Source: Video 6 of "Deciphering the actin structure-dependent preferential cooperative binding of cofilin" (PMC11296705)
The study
The authors use high-speed atomic force microscopy (HS-AFM) of purified proteins, with analysis of published structures, to ask how the helical twist of actin filaments relates to cofilin binding. An actin filament is two strands wound around each other; the distance between neighbouring crossover points, seen as height peaks along the filament, is the half helical pitch.

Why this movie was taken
It follows an actin filament in the presence of cofilin and inorganic phosphate (Pi). Rabbit skeletal actin filaments are held loosely on a weakly positively charged lipid membrane (DPPC/DPTAP 90/10 wt%) in buffer with 300 nM human cofilin 1, 1 mM ATP and 10 mM Pi. There is no fluorescent label: the image is surface topography, brighter meaning higher. Bare and cofilin-bound segments are told apart by peak height and half helical pitch. Single panel; imaged at 2 frames per second; printed clock runs 0.0 to 60.0 s; scale bar 25 nm.

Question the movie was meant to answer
With Pi present, do peak heights and the spacing between peaks change along the filament over time, and if so where, when and in what order?

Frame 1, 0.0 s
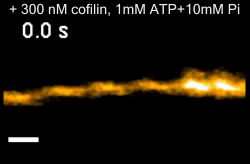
The filament is two strands of actin subunits wound around each other, and cofilin is the small severing protein that remodels it. Cofilin binds between neighbouring subunits along a strand, preferably where they carry ADP, and overtwists the helix. In earlier work this shortens the half helical pitch from about 36 nm to about 27 nm, and the bound protein makes the filament taller and thicker. Binding is cooperative, so cofilin gathers into clusters that grow from their edges. Phosphate at 10 mM should refill the site vacated after ATP hydrolysis, pushing subunits towards an ADP-Pi-like state that resists cofilin. The experiment asks whether twist and height still change under that restraint, and which changes first.

The filament already has two states along its length. Most of it appears bare, with low crossovers roughly 35 nm apart by the scale bar. At one end, two much taller, wider crossovers sit only about 25 nm apart, as expected of an overtwisted cofilin cluster. The cluster runs out of view, so only one of its boundaries can be watched, next to the bare segment. Filament polarity cannot be read here, so whether that boundary faces the pointed or barbed end is unknown. One frame cannot show whether the cluster is growing, shrinking or stalled.

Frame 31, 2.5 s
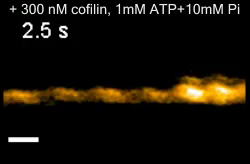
The cofilin cluster holds its ground over these 2.5 s. Its two tall crossovers stay about 22-25 nm apart, and no bare crossover beside them rises to their height. Their height flickers from scan to scan without a lasting trend, so there is no evidence of cofilin being lost or added.

The bare segment keeps its low crossovers near 37-39 nm. The half helix spanning the boundary, from the last low crossover to the first tall one, is slightly shorter in most scans, about 32-34 nm. The cluster's overtwist may therefore already reach a little way into the neighbouring turn, as earlier AFM work found on the pointed-end side of clusters (PMC4337605), although the difference is close to the precision of a single spacing. A few unseen cofilins at the edge could also shorten it. The filament as a whole straightens slightly, as its loose hold on the membrane allows, without changing its crossover pattern.

Phosphate-loaded subunits at the boundary may be resisting cofilin, but this is a short wait: a half helix holds about a dozen subunits, and one or two cofilins joining the edge might not register as a new peak.

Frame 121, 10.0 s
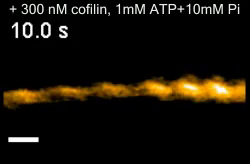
The cofilin cluster now appears to advance into the bare segment by one half helix. The crossover beside its boundary becomes wider and taller at 9.5-10.0 s, approaching the two original cluster peaks. Its distance from the nearest one, about 32-33 nm at the start, is now about 25-26 nm.

The overtwist seems to come first. From about 4.5-5 s this crossover already sits only 21-26 nm from the cluster while still narrow. It looks slightly raised at 7.0-8.5 s, but there it lies on the flank of its tall neighbour, so its height and exact distance are uncertain. Shortening therefore leads the clear widening by about 4-5 s. Overtwist probably spreads a short way past the bound cofilin, making those sites easier to fill. One or two cofilins at the edge, too few to widen the peak, could also explain it.

Farther crossovers remain low and no closer than about 35 nm, so the change is confined to the boundary. Phosphate has not blocked cofilin here, perhaps because some subunits still carry ADP without phosphate. Whether the new peak lasts remains to be seen.

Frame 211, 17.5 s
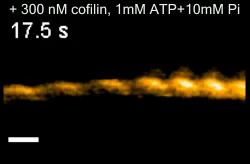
The new cofilin-bound half helix persists, so the advance at 10.0 s was more than a flicker. The crossover that joined the cluster stays taller and wider than the bare ones and about 25-28 nm from its neighbour throughout, which is what stably retained cofilin would give. It remains somewhat lower than the two original peaks, perhaps because its sites are not all filled.

The cluster has not taken a second turn. The next bare crossover rises for a single scan at 13.5 s, about 35 nm from the new cluster edge, and is low again from the next scan on, so this could be a short-lived binding or scan noise. Its spacing, however, shifts: it averages about 37 nm up to 13.5 s and about 33 nm from 14.0 s, with scatter of several nanometres from scan to scan. The next turn may thus be slightly overtwisted while still unoccupied, or hold a few cofilins too sparse to raise it.

Growth in height has therefore paused at the new boundary. Phosphate-loaded subunits ahead may be resisting cofilin, though waiting for chance binding would look the same. The bare turns farther away stay low and long-pitched.

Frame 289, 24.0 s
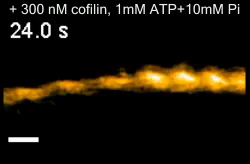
The cofilin cluster consolidates its newest half helix rather than taking another. The crossover that joined at about 10 s is still the lowest of the three cluster peaks up to 20.5 s, but from about 21.5 s it rises to match them, and at 24.0 s all three are similarly tall and wide. This supports the earlier guess that its sites were only partly filled: cofilin probably kept binding along this turn after it had already shortened. Its distance to the next cluster peak stays short, about 24-27 nm, so full height lags well behind the shortened pitch.

The next bare turn is still unconverted. Its crossover stays low, and its distance to the cluster edge scatters widely but still averages about 32-33 nm, the value it took up at 14 s. That fits a small, lasting overtwist just ahead of the bound cofilin, without enough cofilin to raise the peak. The turns beyond it stay long, about 39 and 37 nm. Bound cofilin is retained in the presence of phosphate; whether phosphate is holding the edge back cannot be read from this filament.

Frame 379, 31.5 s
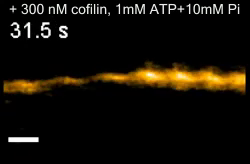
The cofilin cluster has stalled at its current edge, keeping its three tall half helices without gaining a fourth. Its peaks stay about 25-26 nm apart, so the turn that joined near 10 s remains overtwisted and occupied. By 31.5 s the cluster looks somewhat dimmer, but the bare segment dims too, so this is more likely scan variation than cofilin loss.

The bare turn at the boundary wavers rather than converts. Its crossover averages about 32 nm from the cluster edge at first, lies near 36 nm around 27 s, and is then mostly 31-32 nm away until a brief dip to about 23-26 nm at 30.5-31.0 s, which has partly reversed by 31.5 s. It stays low throughout. The next bare turn is longest, about 41 nm, when this one is shortest, so the crossover is mainly moving back and forth between the two with little net overtwist.

That is probably thermal twist fluctuation, with some error in locating a blurred peak, though overtwist could be starting without enough cofilin to raise the peak. Phosphate-loaded subunits may be prolonging the pause, but this filament alone cannot show that.

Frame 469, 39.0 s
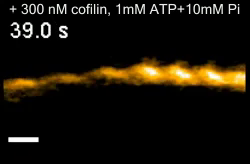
The cofilin cluster remains stalled at three tall half helices, with no lasting gain or loss at its edge. Its peaks stay about 24-27 nm apart. They regain full height by 39.0 s, supporting the earlier reading that the dimming at 31.5 s was scan variation rather than cofilin leaving.

The bare turn at the boundary still hovers between states. Its crossover usually lies about 30-35 nm from the cluster edge, a little short of a normal bare turn. It moves to about 21-26 nm at 35.0 s and again at 36.5-37.0 s, the spacing that came with the first advance, but it stays low and the shortening does not last. A raised ridge joins it to the cluster at 37.5 s, but separate peaks return by 39.0 s, so a scan streak is likelier than cofilin filling the turn. Bare crossovers farther away remain low, about 36-39 nm apart. The turn at the edge can apparently reach a cluster-like twist for a moment without being captured by cofilin.

The stall has now far outlasted the wait before the first advance. Phosphate-loaded subunits ahead could explain this, but so could chance in binding.

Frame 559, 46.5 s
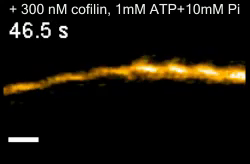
The cofilin cluster still has no new full-height turn, but the bare turn at its boundary is now overtwisted, probably ahead of full occupancy. Its crossover lies about 30-33 nm from the cluster edge until 42.5 s, then about 21-25 nm away from 44.0 s, and unlike the earlier dips it stays there for several scans. The peak is blurred and drawn out, so the spacing is approximate. It rises at 44.0-45.0 s but is low again by 46.5 s, so any added cofilin is sparse or short-lived; the whole filament also looks brighter from about 41.5 s.

The turn beyond lengthens at the same time, from about 39 to about 45 nm, so the two together keep nearly the same length. The overtwist gained at the edge is thus matched by undertwist in the next turn rather than by a shift of the whole bare segment. Transmitted twist or a few cofilins at the edge could cause this. The order resembles that before the first advance: shortening first, height later.

The established cluster keeps its 24-27 nm spacing. Its newest peak breaks up at 45.0 s but is whole again at 46.5 s, giving no sign of lasting cofilin loss. The bare turn farthest from the cluster stays low at about 37 nm.

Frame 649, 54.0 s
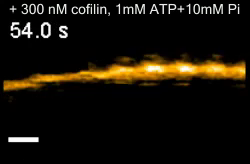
The cofilin cluster now appears to be taking a fourth half helix, ending the long stall. The boundary turn stays about 23-26 nm long through 53.5 s, so the shortening seen from 44.0 s was probably the start of conversion rather than another swing back and forth. Its crossover rises intermittently: it is taller in many scans from 47.0 to 50.0 s, lower at 51.5-52.0 s and clearly raised at 52.5 and 53.5 s, but it mostly stays narrower and lower than the cluster peaks. The next bare turn remains stretched, about 43-44 nm, as if still holding compensating undertwist.

Shortening again precedes lasting height, as in the first advance. Overtwist spreading from the cluster probably helps cofilin fill these sites, although a few cofilins too sparse to raise the peak could have shortened the turn themselves. Occupancy is probably still incomplete.

The established turns keep their 24-28 nm spacing. At 54.0 s the filament moves: the cluster peaks sit about 5 nm from their previous places, the scan is streaked and the bare crossovers are displaced. The wider look of the fourth crossover in that one scan is therefore weak evidence of further filling. Crossovers farther along stay low.

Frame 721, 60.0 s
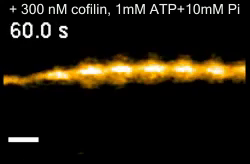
The cofilin cluster's front now appears two half helices farther along the filament, reached in two sudden steps. Between 53.5 and 54.5 s the fourth crossover appears at full height and width, and a narrower, partly raised fifth stands 25-27 nm beyond it. That pattern then holds, with the next bare crossover low and about 37-41 nm away, until 58.0 s. At 58.5 s, one scan later, the fifth is fully tall and a partly raised sixth sits about 25 nm beyond it. The sixth looks weaker at 59.0 s, when most peaks do, and is present again at 59.5 and 60.0 s.

Two processes could give these steps. Cofilin may have filled one turn at a time, which would need roughly ten molecules to bind and overtwist a turn within about a second or less, after earlier turns took many seconds. Or the loosely held filament may have slid lengthwise by about one cluster half helix, bringing more of the existing cluster into view. Each step reproduces the same front, a narrow leading crossover ahead of full ones. The second step matches a slide of about 28 nm better than growth in place; the first fits both about equally well.

A burst of growth is therefore possible but not established, and no shortening ahead of height can be resolved here. The filament beyond stays low and thin, and phosphate's role cannot be judged.

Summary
Cofilin binds actin subunits cooperatively and overtwists the two-stranded helix. A cluster therefore shows as tall, closely spaced crossovers, and its edge is where conditions seem to favour further binding. At 0.0 s two tall crossovers about 23 nm apart adjoined a low bare segment with half helices near 37-39 nm; the turn at the boundary was slightly shorter, about 32-34 nm. That turn shortened to 21-26 nm from about 4.5-5 s, widened and rose at 9.5-10.0 s, and reached full cluster height at about 21.5-24 s. The cluster then stalled, while the next boundary turn fell from about 37 to an average near 32 nm from 14 s and dipped briefly to 21-26 nm around 31 and 35-37 s. It stayed near 23-25 nm from 44.0 s and rose intermittently to 53.5 s. At 54.0-54.5 s and again at 58.5 s the front jumped by one half helix within a scan or two. This is either fast growth or lengthwise sliding of the filament, which fits the second jump better. No lasting loss of cofilin appeared. Phosphate probably made many subunits resemble ADP-Pi actin, which other work shows resists cofilin (PMC4337605). The nucleotide state was not visible, so whether phosphate caused the pauses is unknown.

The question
Yes: with Pi present, both height and spacing changed, and lasting change in height occurred only at the cluster's visible edge. The third turn went from about 32 to 25-26 nm and became fully tall; the fourth went from about 37 nm, through an average near 32, to 23-25 nm and was partly raised by 53.5 s. Compare 0.0, 10.0, 24.0 and 53.5 s. Shortening tended to come first, by about 4-5 s for the third turn and by several seconds for the fourth. The same order was reported for clusters growing without added Pi (PMC4337605). Individual cofilins are not resolved, so a few bound before the peak rose cannot be excluded. The apparent fifth and sixth turns cannot settle the order, because each appeared already close to its neighbour and partly raised. The movie cannot show Pi's effect without a matched Pi-free movie, nor the direction of growth relative to filament polarity, although a shortened bare neighbour is typical of the pointed-end side (PMC4337605).

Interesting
1. The late burst may not be growth. Both late jumps move an unchanged front by about one cluster half helix in a scan or two, whereas the third turn took over 15 s from shortening to full height. Sliding of the loosely held filament could produce this, and so could fast cooperative binding along a patch of ADP actin. That the pattern jumped is clear; the cause is not. A fixed mark on the filament, such as a bound protein, or a wider view that includes the filament's end would separate the two.

2. Twist seems to be traded between neighbouring turns. When the edge turn shortened to about 23 nm at 44.0 s, the next turn lengthened from about 39 to 45 nm, and the distance across both hardly changed. The next turn might hold compensating undertwist until cofilin binding is complete. The shift lasted about 10 s, so it is more than scan noise, but errors in locating the shared crossover also make neighbouring lengths vary in opposite directions. Tests are to track crossovers on many filaments, and to repeat with filament ends anchored against rotation.

3. The filament does not visibly break, although cofilin is known to sever near boundaries between bare and bound segments. Loose attachment may relieve torsional strain, or 60 s may be too short. The intact filament is certain within the field; the reason is a guess. Severing could be counted over longer recordings at different membrane charge densities.

